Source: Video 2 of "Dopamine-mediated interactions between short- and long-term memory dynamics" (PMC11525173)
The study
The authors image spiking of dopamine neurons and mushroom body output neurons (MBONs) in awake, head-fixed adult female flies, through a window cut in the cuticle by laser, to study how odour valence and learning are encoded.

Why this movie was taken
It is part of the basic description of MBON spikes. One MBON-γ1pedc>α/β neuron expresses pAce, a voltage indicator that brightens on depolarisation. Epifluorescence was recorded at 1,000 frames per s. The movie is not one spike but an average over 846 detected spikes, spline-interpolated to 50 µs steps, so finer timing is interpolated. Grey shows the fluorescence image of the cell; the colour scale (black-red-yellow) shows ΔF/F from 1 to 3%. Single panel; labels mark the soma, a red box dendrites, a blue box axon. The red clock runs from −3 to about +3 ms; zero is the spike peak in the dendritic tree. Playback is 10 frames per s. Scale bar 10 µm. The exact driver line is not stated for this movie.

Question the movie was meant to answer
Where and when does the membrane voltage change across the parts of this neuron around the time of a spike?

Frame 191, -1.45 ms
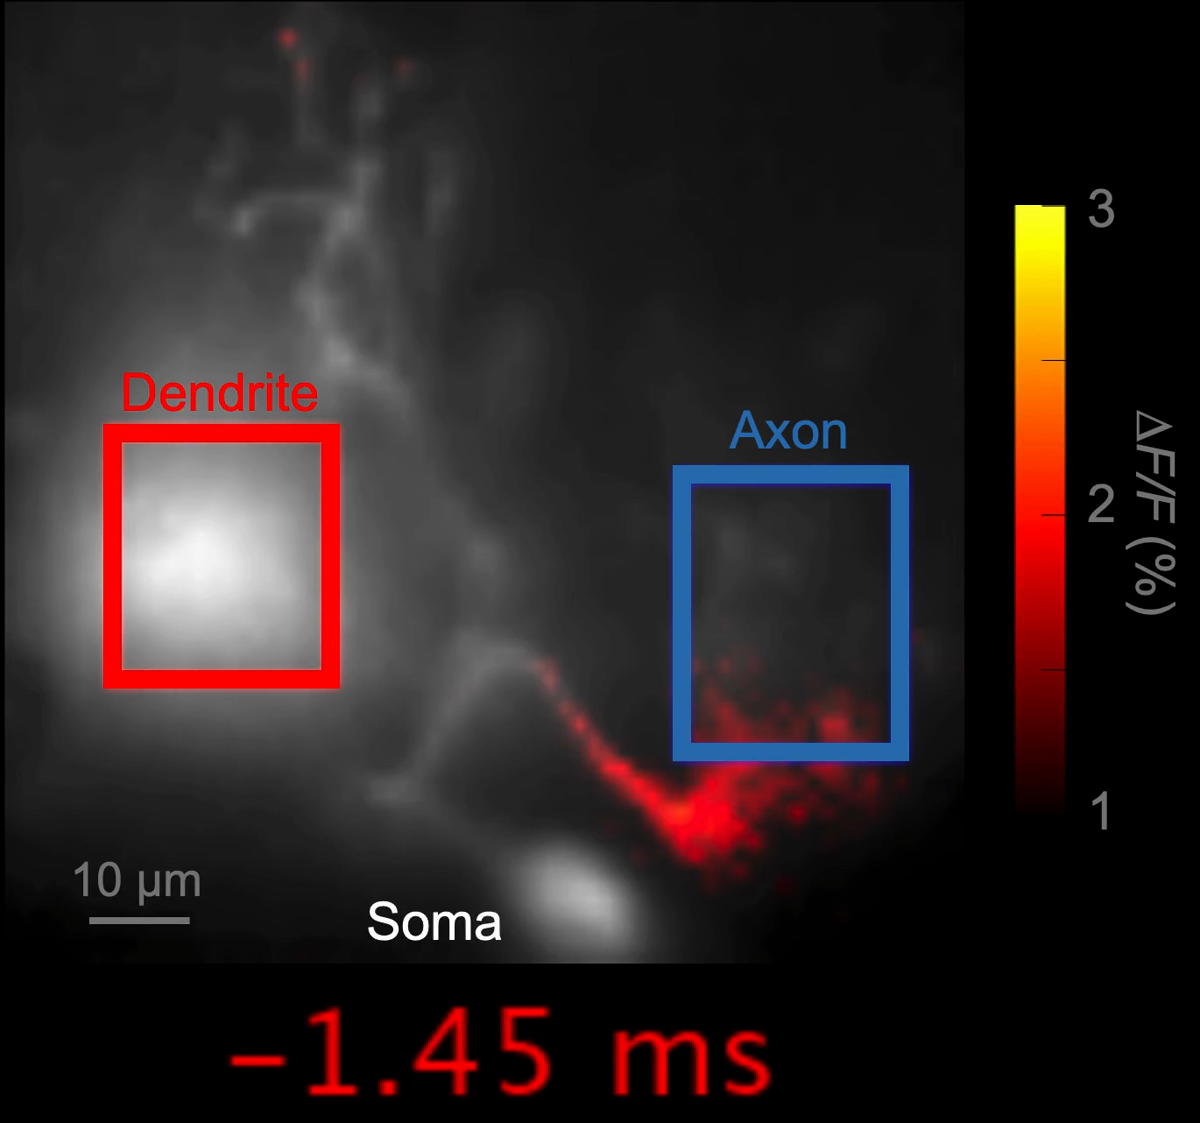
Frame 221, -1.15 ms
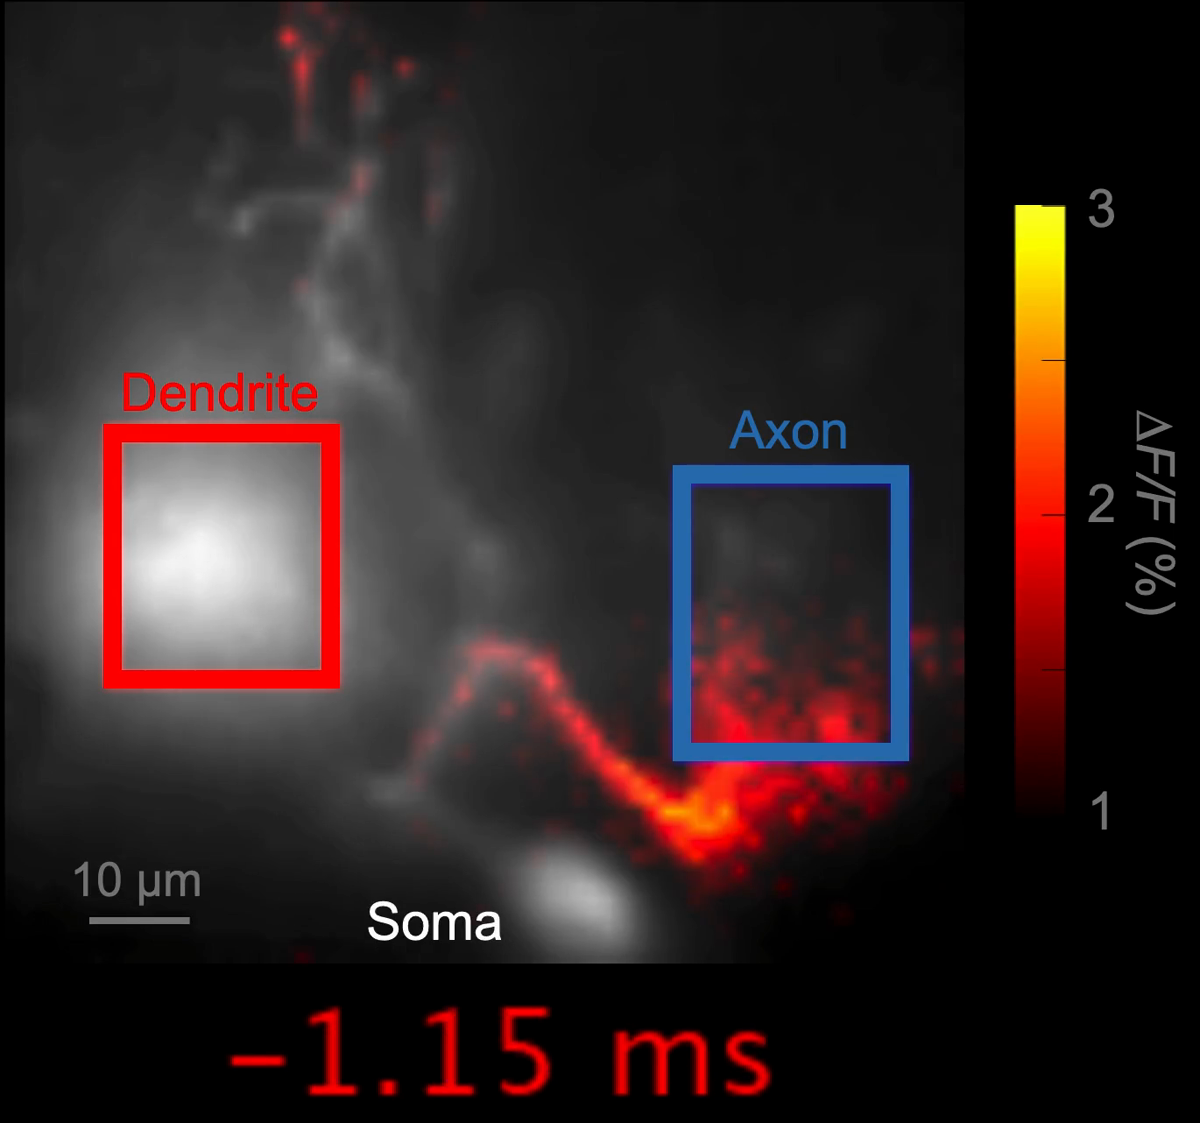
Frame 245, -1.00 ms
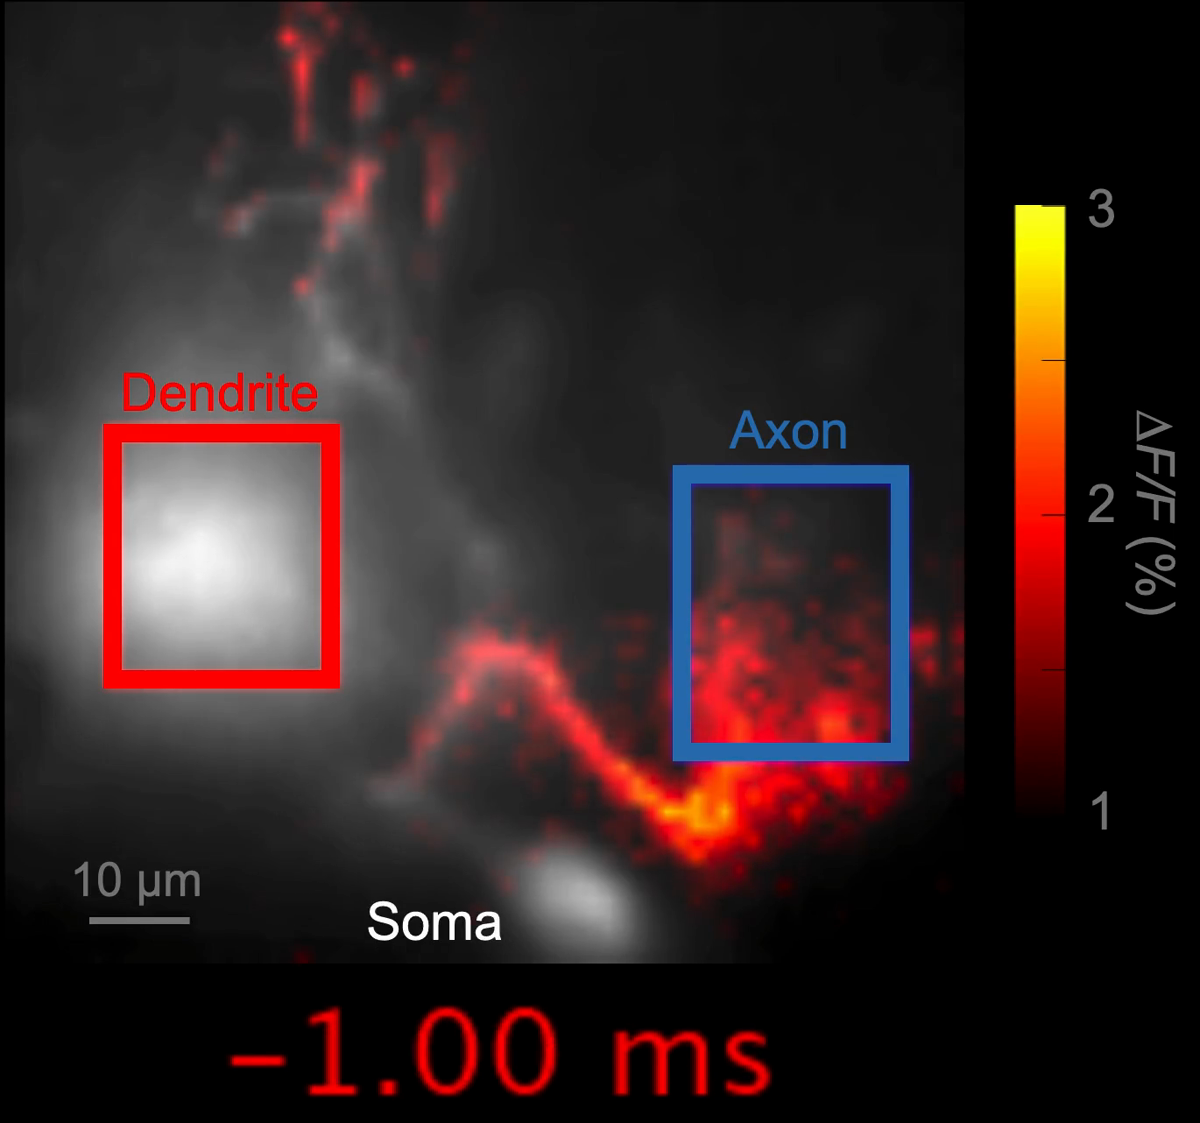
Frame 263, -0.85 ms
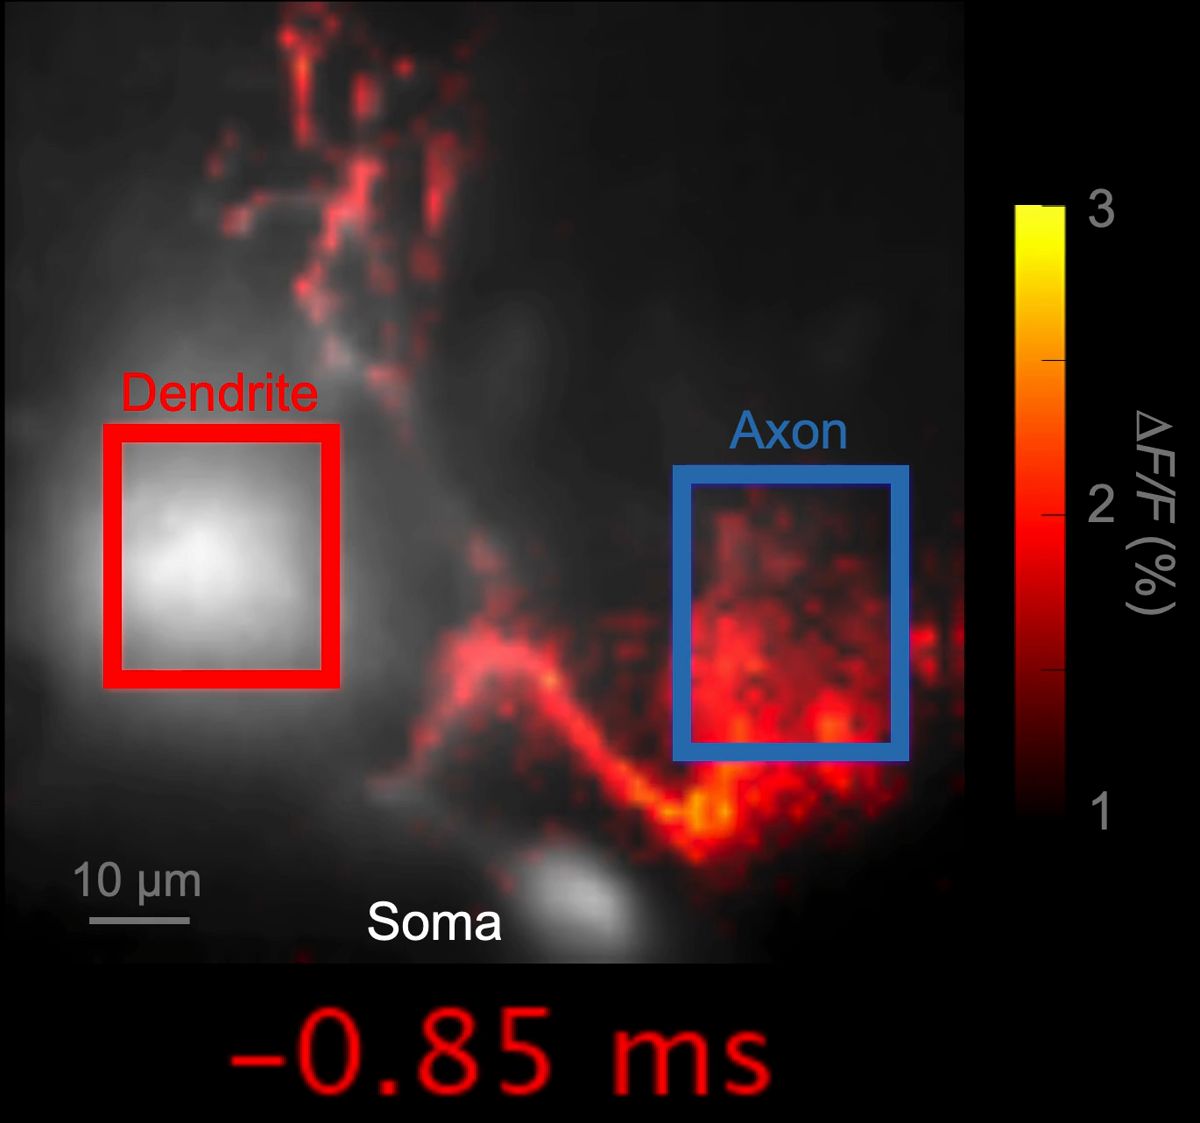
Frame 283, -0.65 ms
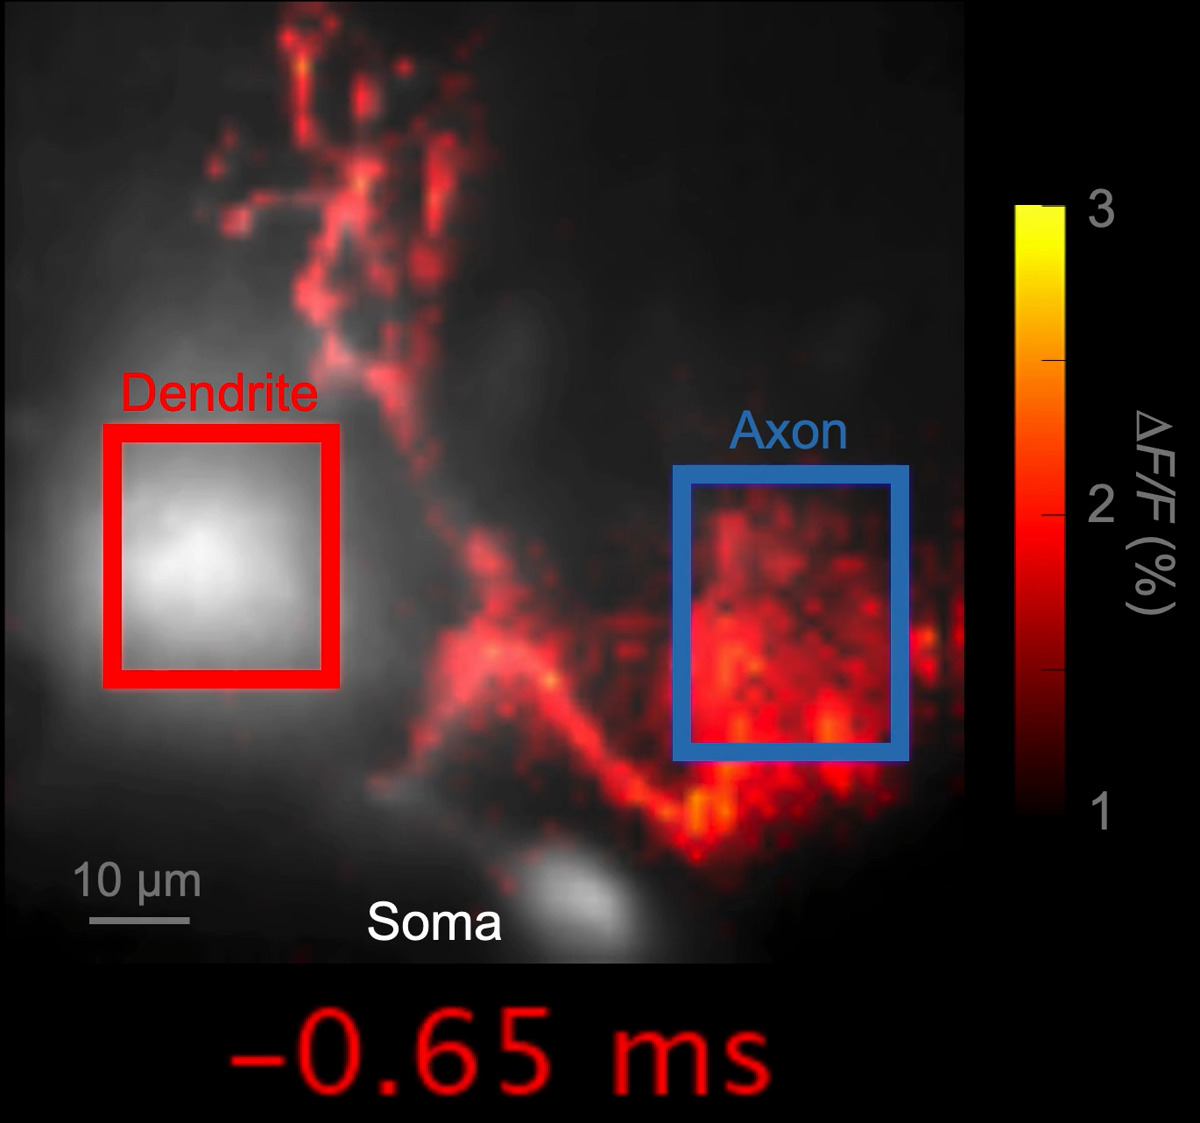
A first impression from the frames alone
The spike appears and recovers first at the proximal axon, and reaches the dendrites weakly and last. Seen: the junction crosses 1% just after -1.8 ms, reaches about 2.5% near -1.0 ms and is silent by about 0 ms. The tuft appears only from about -0.50 ms and peaks at 0 ms near 1.2%. Recovery has the same order as onset, so a fixed threshold alone does not explain it. Axonal branches at the same image level as the tuft still peak about 0.25-0.3 ms earlier. Established: many insect neurons initiate spikes away from the soma, in neurite or axon. Inference: the spike starts in the proximal axon and spreads back into the dendrites, so the input zone would sense each output spike after a delay.

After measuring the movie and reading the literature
Fly neuron spike starts in the axon
In one averaged fly neuron the spike shows in the axon about 0.3 ms before the dendrites, as the authors already report, but the larger one-millisecond sweep seen in the movie is partly a stripe pattern by image row, as expected if the camera reads its rows one after another.

Two tests that would settle this could not be run: a recording with known row times (or the camera turned by 90 degrees), and a sodium-channel map of this neuron. What follows rests on one cell and one averaged movie.

In this mushroom body output neuron the colour appears first where the neurite meets the axonal arbor, then in the arbor, and last in the dendrites. Median peak times are -0.95 ms at the junction, -0.61 in the neurite, -0.44 in the axon box and -0.03 in the dendrite box; onset and recovery keep that order. The reader saw correctly, except that the dendritic spike is not especially weak: the paper plots about 1.9% against 2.4%.

The map of times is, however, largely striped by image row. From the top edge to the middle timing gets later in 13 of 13 steps, so branches farthest from the junction light before the trunk. Along the path from junction to top branches, distance alone explains 7% of the variance, row 55% and both 76%. Inside the axon box timing is flat across columns. A sensor read from its middle row outwards would do this, and the paper used a Zyla 4.2 at 1,000 Hz; that this camera reads so is general knowledge. I found no correction described. The pattern is seen; its cause is inferred. The row slope also differs between structures, so the camera is not the whole story.

Comparing pixels in the same rows removes the camera. The axon arbor then leads the dendrite in 9 of 9 bands, by 0.35 ms on average (CI 0.29-0.41). The junction stays first at all five row delays I tried, leading the dendrite by 0.4-0.7 ms, and a joint fit keeps a path term of about 0.14 ms per 40 um. So axon-first spiking survives, while the visible sweep of about 0.9 ms probably shrinks. That the spike starts exactly at the junction is less sure, since no dendrite shares its rows. Active and passive invasion cannot be told apart. The soma hardly lights, although the caption speaks of spread to it.

The biological claim is the authors' own. The main text says that spikes back-propagate from axon to dendrite and may serve plasticity. Extended Data Fig. 2 plots this cell at -0.3 ms and three further MBON types, all axon-first; caption and Supplementary Discussion agree. My same-row value matches their figure, whose boxes lie at nearly the same rows. What is left is a caution: in this movie, trust sub-millisecond order along rows, not between them.

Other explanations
- Camera delay alone, no axon lead: about 0.07. Against: 9 of 9 same-row bands; bottom-top asymmetry.
- Propagation from the junction alone: about 0.05. Against: top tips lead the trunk, 13 of 13 steps; path alone 7%.
- A second early site in the top branches, plus propagation: about 0.1. For: would also give early tips. Against: needs row-aligned timing in the axon box by coincidence. Untested.
- Fixed 1% threshold or amplitude: about 0.05. Against: peak and centroid order agree with onset order. The reader's argument from recovery order does not exclude the camera, since row delay shifts onset and recovery alike.
- Passive spread and dendritic filtering rather than active backpropagation: about 0.4, as a form of (A). The dendritic waveform is broader; active and passive cannot be separated here.
- Out-of-focus light mixing compartments: likely present; may explain the unequal row slopes; should shrink the axon-dendrite gap. Untested.

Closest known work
- PMC11525173 (opened): nearest; same cell, same claim, same -0.3 ms. Left as new: only the caution about row timing in the movie.
- PMC10069864 (passages opened): MBON-alpha3 recordings and model; small somatic spikes (4.3 mV), electrotonically compact dendrite; cites Ravenscroft et al. 2020 (not opened) for sodium channels in putative axonal initiation zones. Fits axonal initiation and a quiet soma; another MBON, no imaging of spread.
- PMC13643278 (passages opened): Para marks axons but not terminals of T4/T5; no MBON passage found.
- PMC10287160 (abstract only): Para and Shal cluster in an axon-initial-segment-like region.
- PMC10316460 (abstract only): Para in dendrites of chordotonal neurons, a counter-example in another cell type.
Searches for rolling-shutter timing in voltage imaging returned nothing close.

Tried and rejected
- Supplementary Video 1 as a repeat: unsuitable.
- One row slope for all structures: slopes disagree, so corrected times are given as a range.
- Moving the middle row (105-130): axon, neurite and junction stay ahead of the dendrite.
- Spline bias as the source of order: up to about 0.15 ms distortion of the lag, no reversal, in simulation.
- Column-wise spread inside the axon box: none found.
- Sodium-channel map of this neuron: not found in print.
- My first draft gave a corrected lead of 0.3-0.55 ms; checks support 0.4-0.7 ms for junction and about 0.3 ms for arbor, and the wording is changed.
- First script failed for memory, redone.

